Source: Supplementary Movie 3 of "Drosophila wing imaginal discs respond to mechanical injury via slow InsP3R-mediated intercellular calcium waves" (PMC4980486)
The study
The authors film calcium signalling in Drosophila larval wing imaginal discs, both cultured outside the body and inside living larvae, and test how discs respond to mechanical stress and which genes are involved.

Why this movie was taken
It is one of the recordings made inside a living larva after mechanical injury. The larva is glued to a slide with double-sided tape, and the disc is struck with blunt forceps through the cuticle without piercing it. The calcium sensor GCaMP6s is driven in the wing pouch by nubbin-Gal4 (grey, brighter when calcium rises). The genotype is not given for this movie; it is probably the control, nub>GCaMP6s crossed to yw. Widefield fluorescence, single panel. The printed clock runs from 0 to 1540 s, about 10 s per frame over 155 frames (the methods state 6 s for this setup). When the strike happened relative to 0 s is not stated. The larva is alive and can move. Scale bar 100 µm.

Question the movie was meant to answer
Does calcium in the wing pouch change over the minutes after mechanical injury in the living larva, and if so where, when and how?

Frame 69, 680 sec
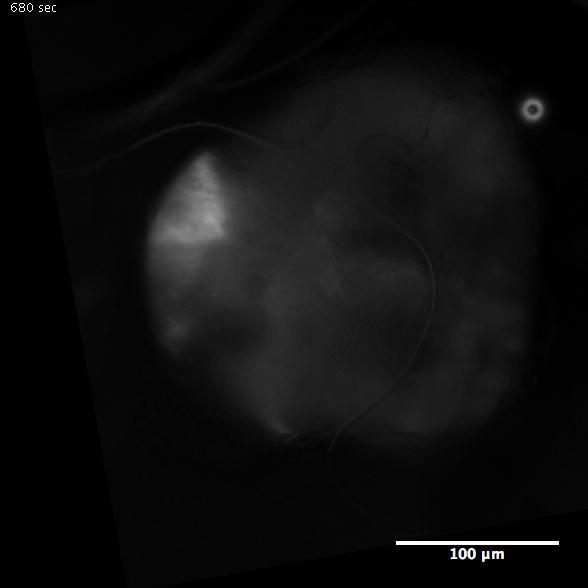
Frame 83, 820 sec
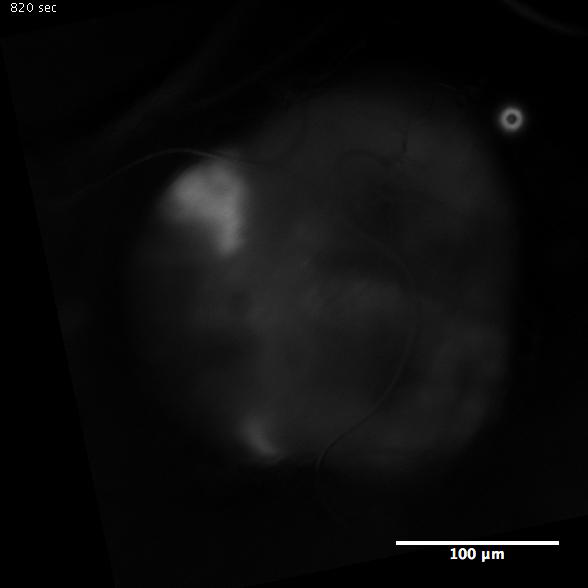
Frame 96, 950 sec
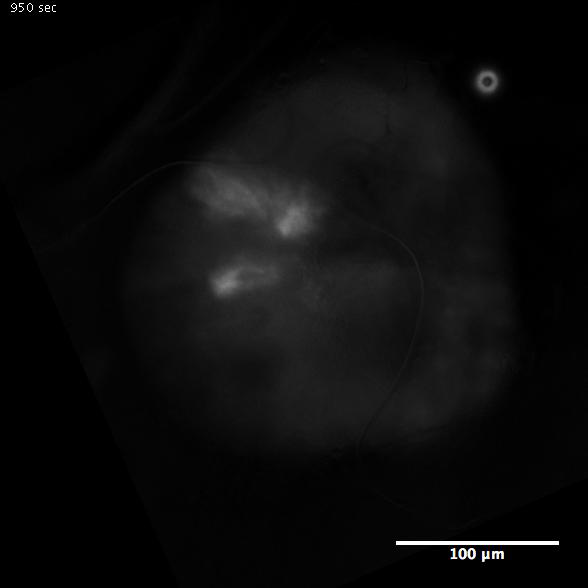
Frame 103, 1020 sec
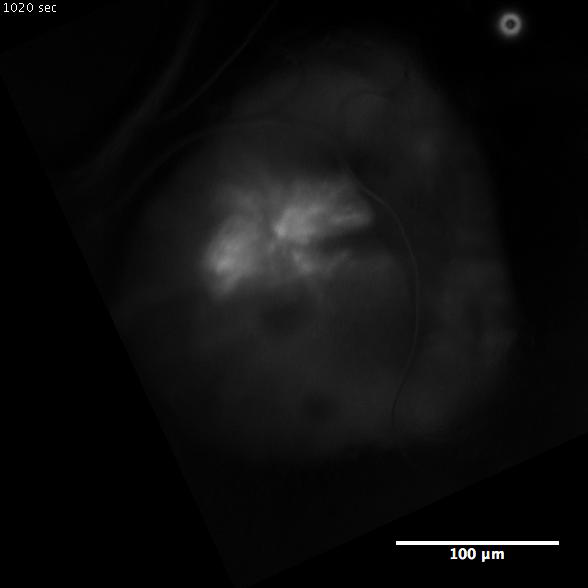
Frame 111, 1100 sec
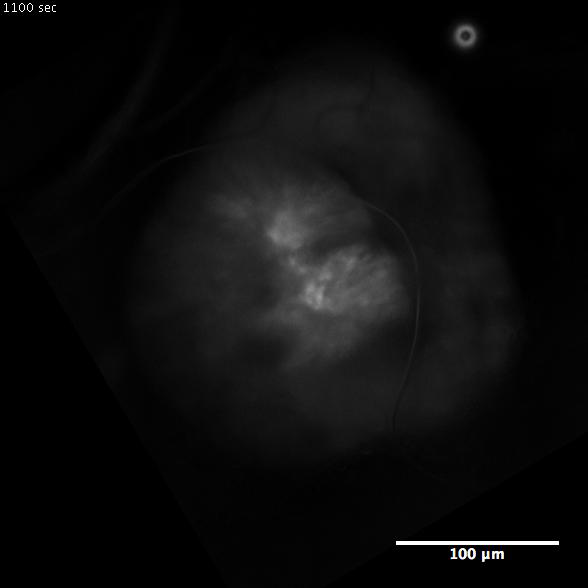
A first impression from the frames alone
The wedge's straight margin lies roughly in line with the cleft and streak, as if one line crosses the pouch. Frames: at 660-700 s the wedge's base points across the pouch and passes within about 15 µm of the thin streak that marks the resting lobe beside the cleft. By 1360 s both have turned in the view and still roughly line up (by eye). Notes treated the two as separate boundaries. Inference: both could mark one anatomical line, such as a compartment boundary or a long fold, where coupling or recovery time changes. Calcium clears on one side of it while staying high on the other.

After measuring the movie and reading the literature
One line across the wing pouch delays calcium
In one fly wing disc filmed inside an injured larva, a bright calcium wedge at the rim ends on the same tissue line in two successive waves, and that line continues to where the wave halts in the middle of the future wing, although what the line is and whether it really blocks calcium remain untested.

Missing first: no compartment, membrane or coupling marker exists for this movie, and only one disc shows the effect. Cause is untested.

The first reader saw a bright wedge at the rim whose straight base seemed to point at a cleft and streak across the pouch. I aligned all frames to the resting texture and fitted the lines. In 2 of 2 edge waves, 600-700 s apart and after the disc had turned in view, the base sits on the same tissue line within about 3-4 um. Extended across the pouch it usually meets the dark cleft within 8 um, with a typical tilt of 8-12 degrees, and misses the streak ridge by about 20 um. The alignment is real but rough, and with the cleft.

The middle of the pouch adds support. The second wave fills the upper half and leaves the lower half dark for 80-90 s; the lower half then lights separately and spreads back. In frames 105-108 the upper edge is straight and lies 1-6 um from the extended wedge line (-3 to 13 um across thresholds). In the first wave the front waits at least 30 s just beyond the line, then crosses. So a delay occurs in 2 of 2 central passages, and a separate restart in 1 of 2.

Several measurements go against a simple barrier. The rim front crosses the line without stopping in 2 of 2 waves. During most of the long pause the halted edge is stepped and tilted, not straight. The resting image shows a dark cleft only on one side, with no valley at x 240-310. At the rim, much of the sharp margin is a fixed brightness step (rest 17%, peak 27-29%); once normalised, wave 3 clears steadily and only wave 2 keeps a pause of about 50 s. The dark intervals above and below the line are similar, 740 and 780 s, so the lower half may simply be late in its own cycle.

I favour a fixed anatomical line that is a leaky obstacle in the centre, at about 45%, with recovery lag the main rival. The source paper cites this movie only for recurrence. Supplementary Fig. 2B shows, in another disc, lines across the pouch with wave patches either side, without comment. Balaji et al. reported folds bounding waves; a delaying line across the pouch would be a new case of that kind. Three likely earlier papers could not be opened, and Movie 2 gave no verified repeat.

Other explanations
1. Recovery phase lag: the lower half is simply later in its own cycle and is fed by another route, so the dark strip is a meeting zone. About 22%. For: dark intervals are similar, 740 s above (frames 21-95) and 780 s below (29-107); the lower half starts away from the line; no valley at the centre. Against: the rim margin falls on the same line and the cleft is a visible structure.

2. Compartment boundary with weaker coupling: about 15%. For: a line across the pouch; dye-coupling compartments are a cited lead. Against: no marker, axes unknown, the rim crosses freely, wave 1 crosses.

3. Chance or radial geometry joining a rim brightness step to a hinge cleft: about 15%. For: 8-12 deg mismatch, toy chance 2-7%, static step. Against: the central edge lies between them on the line in frames 105-108.

4. Imaging or registration artefact: about 3%. Camera-fixed light is excluded by rotation; jitter remains.

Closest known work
Nearest paper opened: PMC5317010 (Balaji 2017; keyword passages). Same: calcium waves in wing discs are bounded by anatomical lines (dorsal and ventral hinge folds), with restriction even before folds are deep. Left as new: a line across the pouch, not around it, in vivo after injury, that delays the wave and is then crossed or bypassed.

PMC8601605 (opened by keyword): spikes-to-waves gap-junction model; no such line in the passages returned.

PMC4980486 (source, opened): inx2 clones stop waves at the clone border, a genetic barrier, not a natural line.

Not readable, so novelty is uncertain: PMC6382932 (Brodskiy 2019), PMC346389 (Weir and Lo 1982), PMC4605135 (Narciso 2015). PMC5126554 (abstract only): A/P fold formation is normally suppressed in wing discs.

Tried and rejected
Complete barrier: rejected (rim fronts cross in 2 of 2, wave 1 crosses the centre). Collinearity with the streak ridge: rejected (about 20 um off). A sharp clearance boundary from fixed-threshold maps: reduced after peak normalisation. A continuous visible fold: not supported at x 240-310. A straight halted front for the whole pause: rejected, only frames 105-108. Movie 2 as a repeat: rejected. Fits of frames 75-79 and from 144 on, and of frames 129-131, catch other edges or are unstable and were not used. First registration attempt failed on a code error.

